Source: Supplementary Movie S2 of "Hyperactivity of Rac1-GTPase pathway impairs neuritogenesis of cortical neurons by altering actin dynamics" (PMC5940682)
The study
The authors use mice lacking ArhGAP15, a protein that negatively regulates the small GTPases Rac1 and Rac3, to ask how this regulator affects the development of cortical pyramidal neurons, including their neurites and actin cytoskeleton.

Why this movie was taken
It is the knockout example, paired with a wild-type movie. Neurons were dissociated from the cortex of ArhGAP15-/- mouse embryos at E15.5, electroporated with RFP-Lifeact and filmed live after 2 days in culture, at 37 °C and 5% CO2 with a 40x oil objective. Red is RFP-Lifeact, which binds actin and is used to show sites of active actin assembly and disassembly; only cells that took up the vector are red. The grey image appears to be transmitted light, showing unlabelled cells too; the paper does not describe it. Single panel, no labels. The methods give one frame every 10 s for 5 min, which fits the 31 frames. No scale bar.

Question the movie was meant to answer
How does actin move at the growth cones of a neuron without ArhGAP15?

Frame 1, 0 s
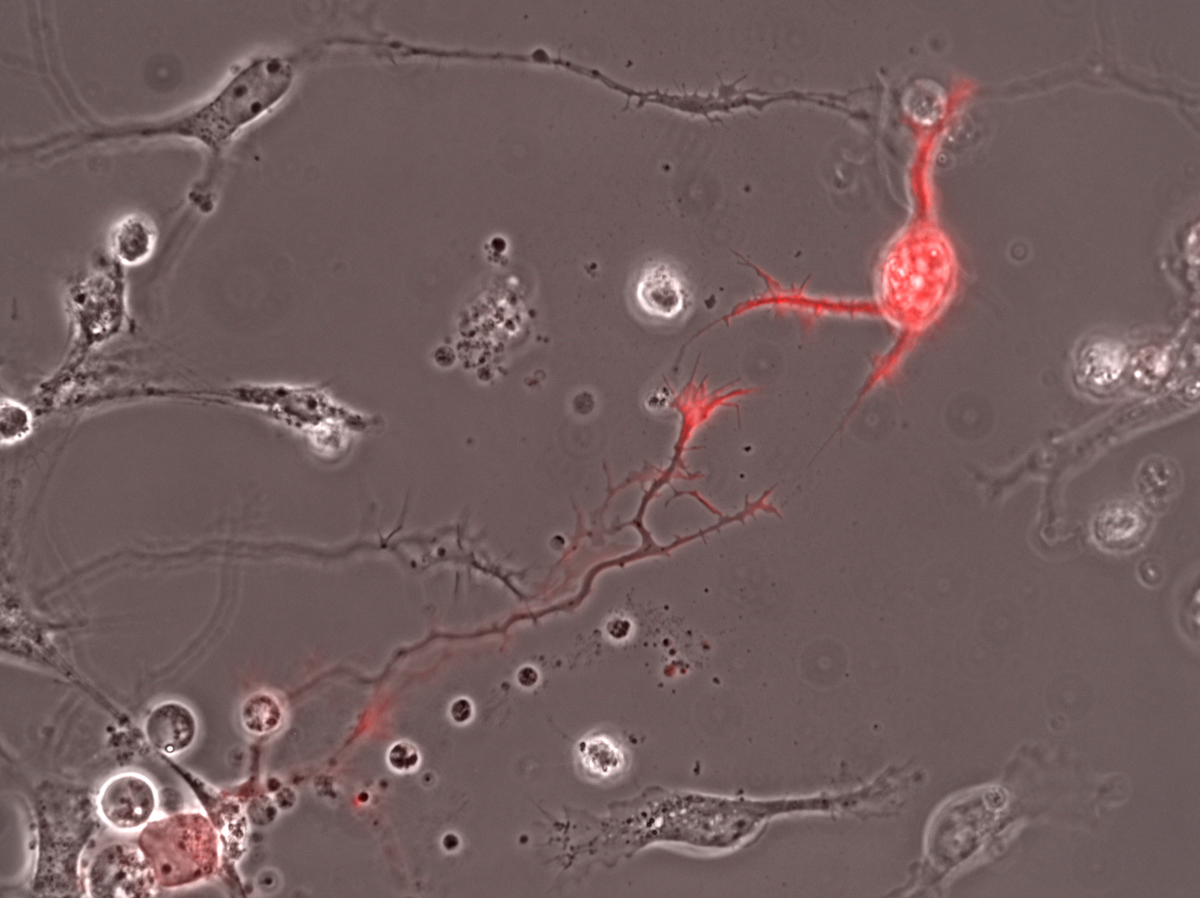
Young cortical neurons are extending neurites tipped by growth cones, motile endings that steer by remodelling actin. Typically, actin assembles at the leading edge, flows rearward under myosin II and is disassembled behind, while microtubules consolidate the shaft. Active Rac recruits the WAVE complex and Arp2/3 to build branched networks; bundled filaments form filopodia. ArhGAP15 speeds GTP hydrolysis by Rac, so its loss should leave Rac1/3 active for longer. The movie asks how that altered balance plays out in actin at the tips.

At this moment the long branched neurite, probably belonging to the dimly labelled cell body at its far end, carries its strongest Lifeact signal in a splayed growth cone with many filopodia, while its shaft is faint. Filamentous actin is therefore concentrated at that tip, and a sister branch ends in a smaller spiky cone. The brightly labelled neuron nearby has several neurites; one bears side filopodia and thin terminal extensions, another tapers to a fine process. Its bright soma probably reflects high expression, cell thickness and unbound probe as much as actin filaments. Unlabelled neighbours share the dish, with rounded, probably dying cells and debris. One frame shows where actin is, not yet how it turns over.

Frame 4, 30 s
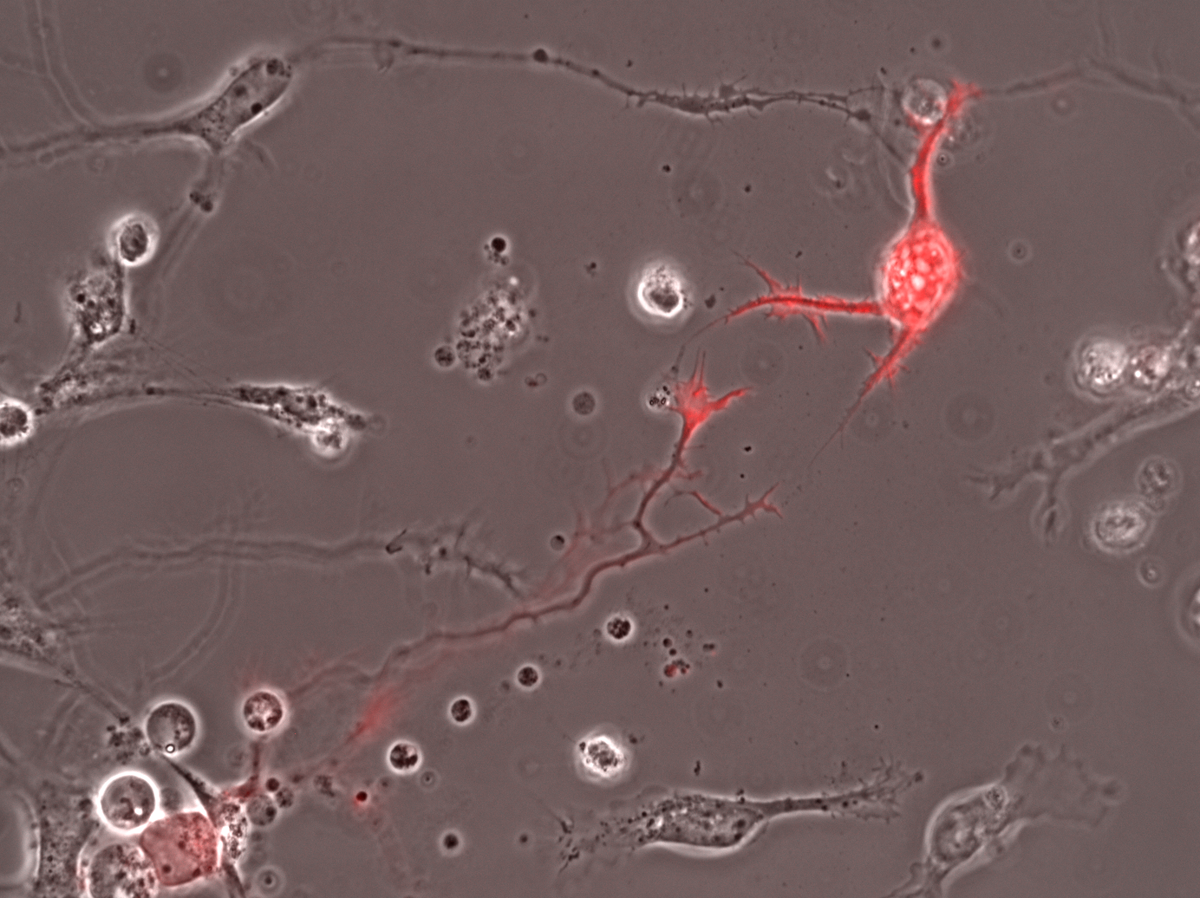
The main growth cone is rearranging its actin faster than it is moving: within 30 s its filopodia regroup while the cone's base stays put. At the start several filopodia fan toward the labelled neuron; over the next 20 s those on that side shorten or fold together into one thicker arm. At the front a second, shorter filopodium lengthens until, by 30 s, it stands parallel and almost level with the tall spike beside it. The Lifeact-rich palm persists, so filaments there are probably being replaced as quickly as they are lost. Side-by-side filopodia probably draw together by sweeping and bundling, and the shortening ones by rearward flow outpacing tip assembly; 10 s sampling cannot separate these.

The sister cone barely changes, so the activity is local to each tip rather than shared along the neurite. Side filopodia on the labelled neuron's processes look crisper and one lengthens slightly, but a focus shift contributes. Rapid filopodial turnover also occurs in normal cones, so this alone does not show an effect of losing ArhGAP15.

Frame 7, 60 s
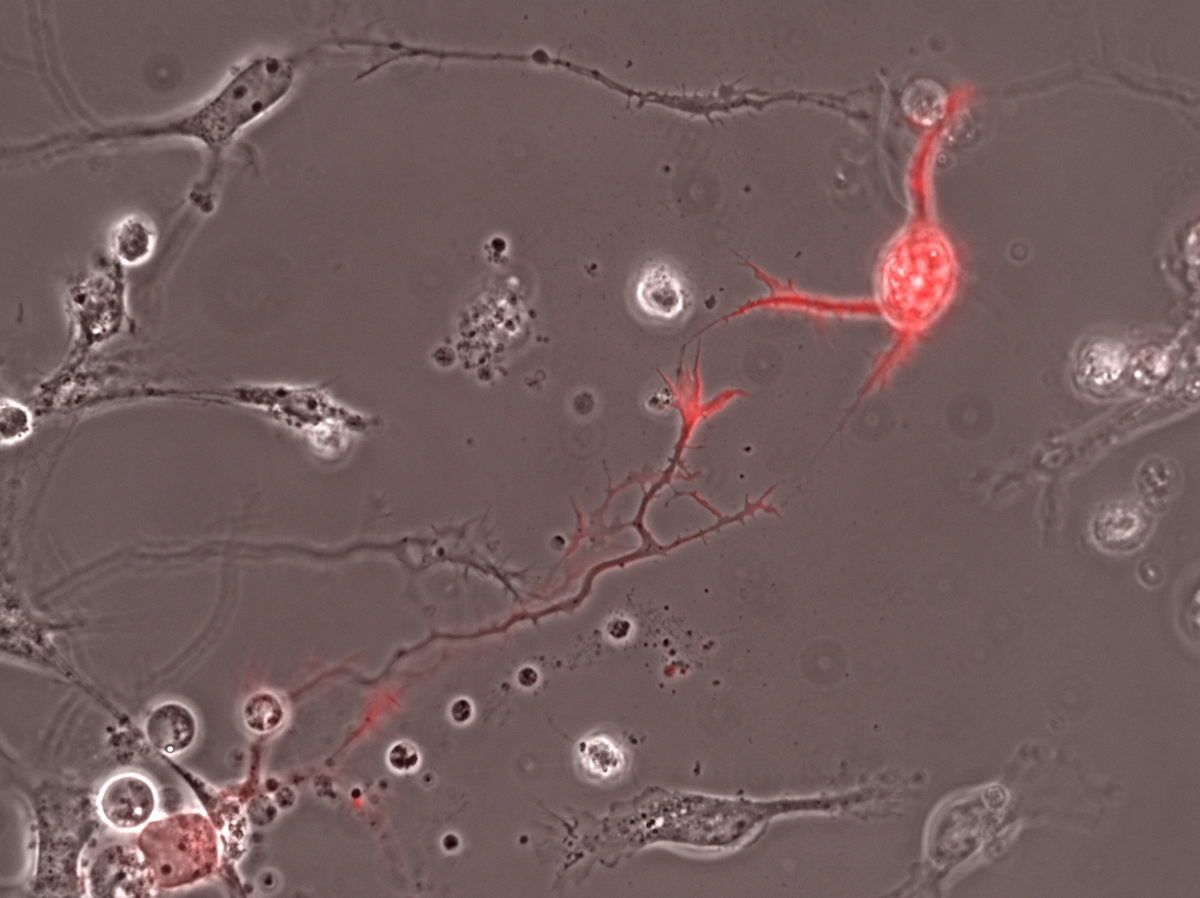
The main growth cone keeps reshaping its actin without advancing, and two parts of its front behave differently. The arm facing the labelled neuron ends in a fork at 40 s, with one kinked prong angled outward. By 50 s that prong has swung back to lie along the arm's flank, pointing toward the shaft, and by 60 s it has merged with the arm or withdrawn, leaving a single Lifeact-rich wedge. The swing within 10 s suggests that the prong is carried at its root, by actin flow or myosin, and then zippers into the arm. At the front, the paired spikes have joined into one by 40 s, which lasts throughout, so some bundles outlive their neighbours; a cleft now separates it from the arm. The sister cone again changes little, which supports local control of actin at each tip.

An unlabelled neurite near its soma shows a slender side process that turns from a hazy outline at 40 s into a crisp rod by 50 s, mostly by coming into focus. The same shift makes the labelled neuron's side filopodia fade and resolves the haze beside the long neurite into spiky, Lifeact-positive branches, so neither is evidence of actin loss or assembly.

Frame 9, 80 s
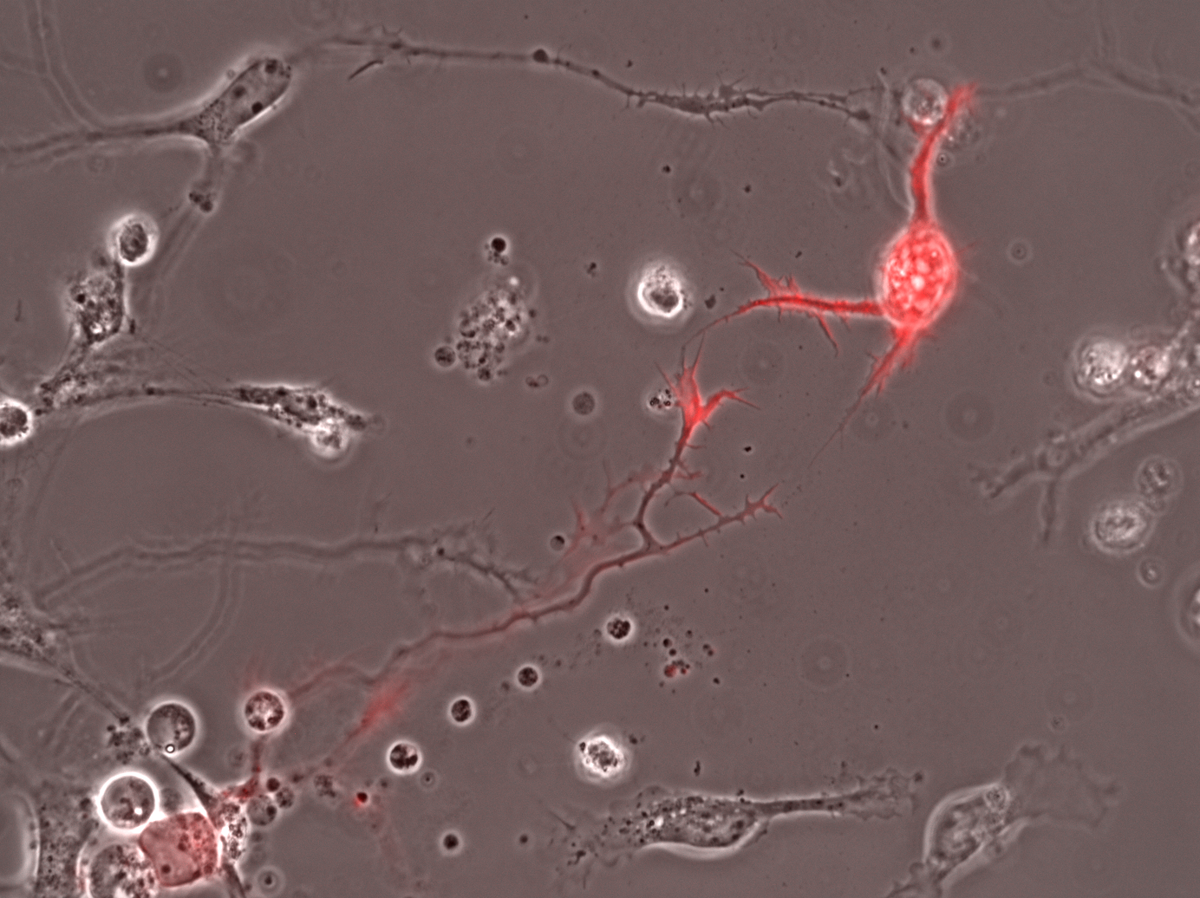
The main growth cone splits the arm it had just consolidated and, at its front, pushes a spike out to the labelled neuron. The wedge on the arm narrows by 70 s and sends out a fine prong, and by 80 s it ends in thin, diverging filopodia on a slimmer stalk. Within 20 s, actin at this edge passes from a compact form back to separate bundles. Probably the membrane between them withdrew as its branched network was disassembled or pulled rearward, while the bundles kept assembling at their tips; unzippering of bundles is another possibility, and either way the earlier merger was short-lived.

The front spike lengthens steadily, and by 80 s its tip reaches the labelled neuron's fine process in projection; true contact cannot be judged. A short new filopodium also sprouts at the arm's root. The Lifeact-rich palm persists and the neck stays put, so this is exploratory reach rather than net growth. The sister cone changes little. A side filopodium on the labelled neuron looks longer and sharper, but refocusing probably explains much of this, because the neuron's other fine processes sharpen too.

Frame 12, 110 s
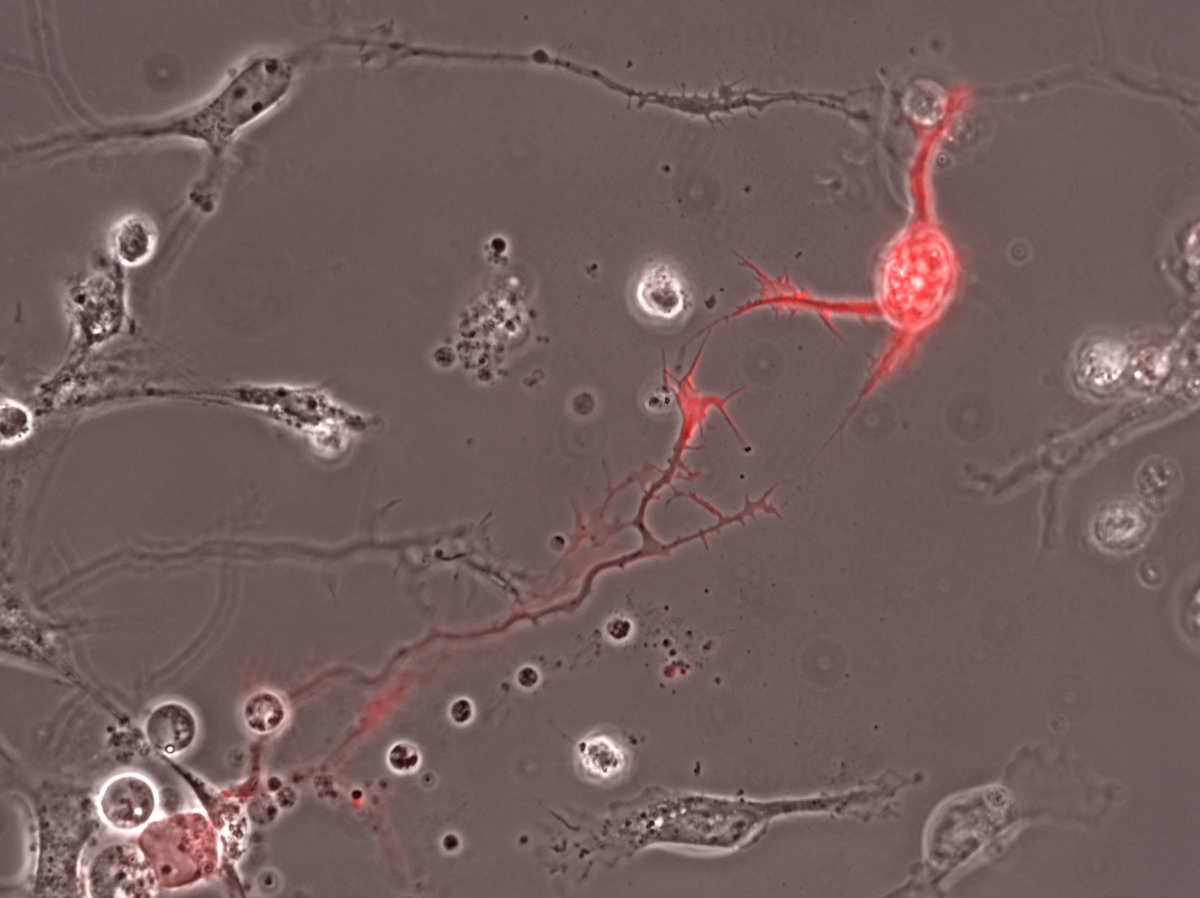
The main growth cone draws in the arm beneath its two prongs, and the prongs respond differently. Between 80 and 110 s the fork moves back toward the palm. The upper prong's tip stays almost still, so that filopodium about doubles in length mainly because its root retreats; the tip is probably held by adhesion. The lower prong grows by about half, but its tip is not held: it swings away from the labelled neuron until it lies beside a speck of debris. Actin flow or myosin pulling at the shared root could explain both the retreat and the swing, and tip assembly must add to the lower prong.

At the front, the palm's edge falls back and neighbouring filopodia converge into one spike with a broader, Lifeact-positive base. Its tip stays on or beside the labelled neuron's fine process, close enough to touch, though depth is unresolved. The neck holds position, so exploration is still not net advance. The sister cone keeps its form, but a side filopodium on its shaft is lengthening. Side filopodia appearing along the unlabelled neurite largely reflect refocusing.

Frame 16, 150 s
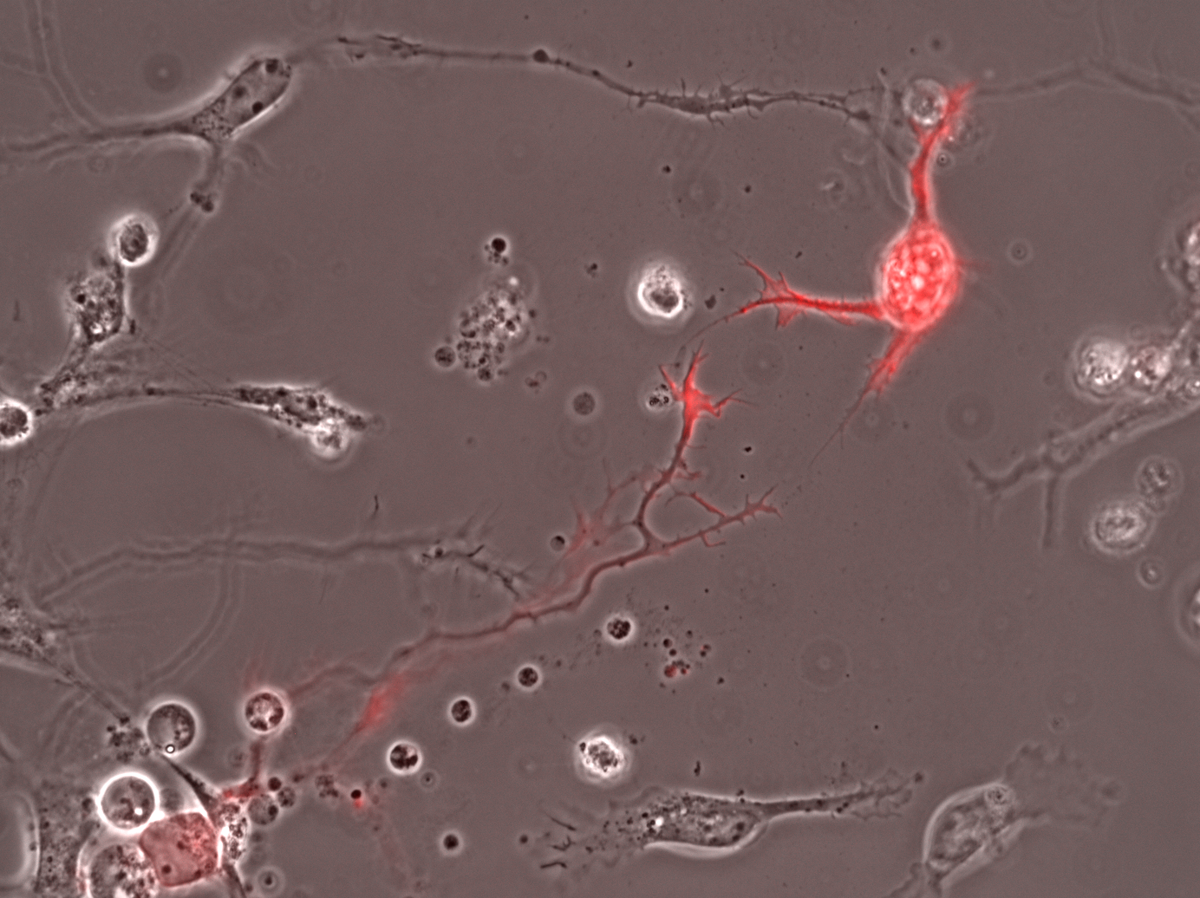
The main growth cone switches from probing to withdrawal. Its lower prong, longest at 120 s, leaves the debris speck, sweeps forward by 130 s, buckles by 140 s and is folded into a hook at its root by 150 s. The speck stays put, so any contact did not hold. Tip assembly has probably slowed while pulling at the root continues; in other neurons filopodia kink and collapse near cofilin-rich bases under myosin II (PMC9068697). The upper prong goes slack and wavy at 140 s although its tip stays in place, which suggests an anchored tip. A faint, thin filopodium also leaves the arm by 150 s, perhaps the distal part of the folded prong.

The front spike's tip backs away from the labelled neuron's process from 120 s, but only slightly. The spike meanwhile thickens with Lifeact and gains small side points. The palm stays bright, so the cone loses protrusions without collapsing. The sister cone keeps its form, yet the filopodium on its shaft, about doubled in length between 80 and 140 s, kinks sharply at 150 s. On the labelled neuron, a side filopodium near the soma folds in along its shaft while a webbed, spiky protrusion grows farther out.

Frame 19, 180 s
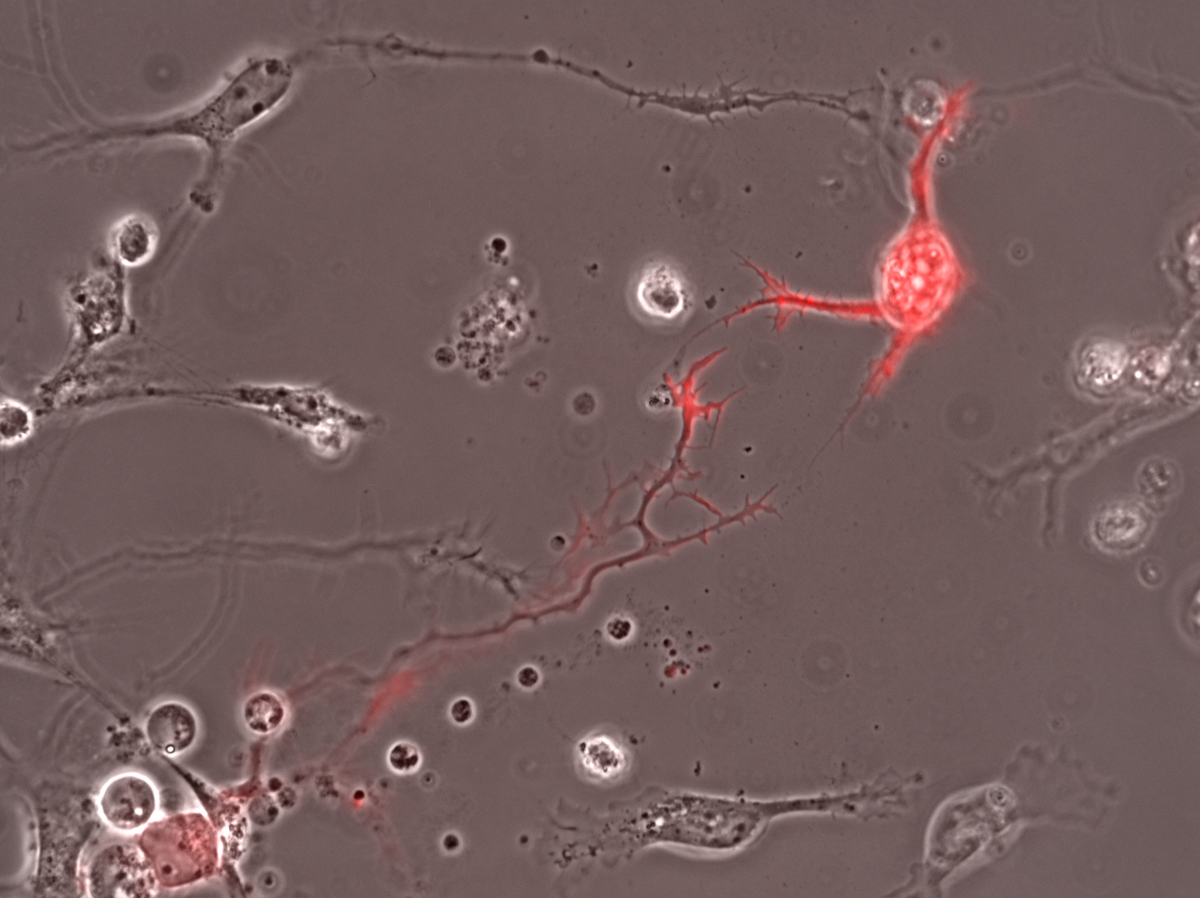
The main growth cone keeps its arm but turns it over in parts. The thin filopodium that left the arm at 150 s sweeps round: faint and out of focus at 160 s, it points back along the shaft by 170 s and is longer and sharper by 180 s. It is barely Lifeact-positive, perhaps because it holds few filaments. Pivoting at the root therefore set its direction, with a smaller share from tip growth. The arm's other filopodium, facing the labelled neuron, keeps its tip in place throughout, so this one adhesion, if that is what holds it, outlasts the changes around it.

The front spike is a broad, Lifeact-rich taper by 170 s, then bends toward the labelled neuron by 180 s. The short arm beside the debris clump swells into a flap at 160 s, and a thin web then bridges it to the spike, enclosing a gap. Branched actin probably spreads membrane there. A small new spike rises between front spike and arm. The neck stays put, so there is no net advance. The sister cone changes little, while the kinked filopodium on its shaft has collapsed to a stub by 170 s.

Near its soma, the unlabelled neurite shows a slender side process again from 170 s, but focus may contribute.

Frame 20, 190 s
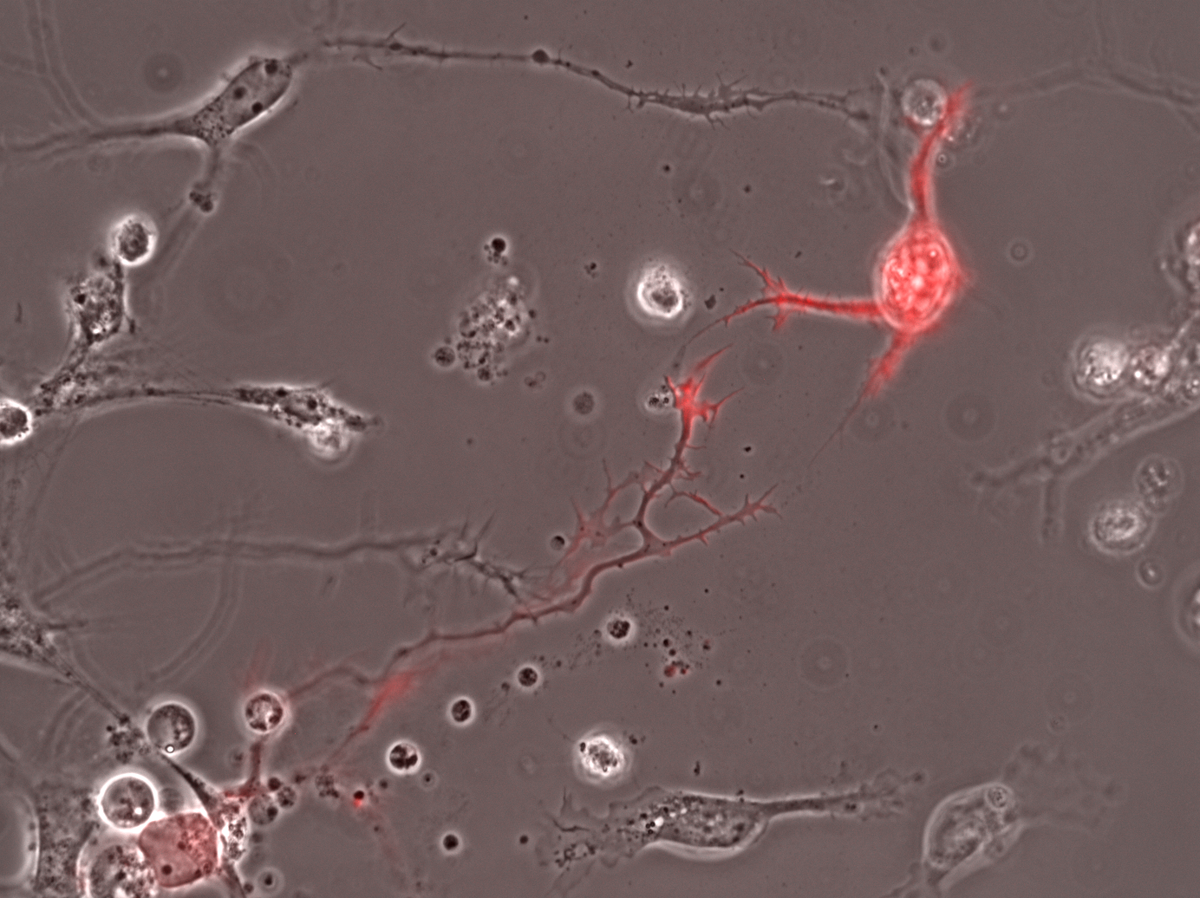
The main growth cone is taking back its backward-pointing filopodium: within 10 s the prong shortens and its far half fades, though a remnant still hangs from the arm. Its faint Lifeact signal fits a slender bundle with few filaments, which could be reeled in quickly once tip assembly slowed, although a swing out of focus remains possible. The arm's other filopodium, facing the labelled neuron, keeps its tip and length, so the loss is specific to one filopodium.

The front spike also changes without retracting. Its tip edges on toward the labelled neuron while the shaft behind it turns diffuse, probably because that part lifts off the substrate, and Lifeact is now strongest in the palm at its root. Every labelled cell is dimmer at 190 s, so the overall dimming is not biological. In the notch between spike and arm the small new spike has lengthened, and palm fills in beside the debris-side arm. Probably branched actin, which Rac promotes, pushes membrane forward between the bundles. The neck stays put and the sister cone changes little, so turnover still brings no net advance.

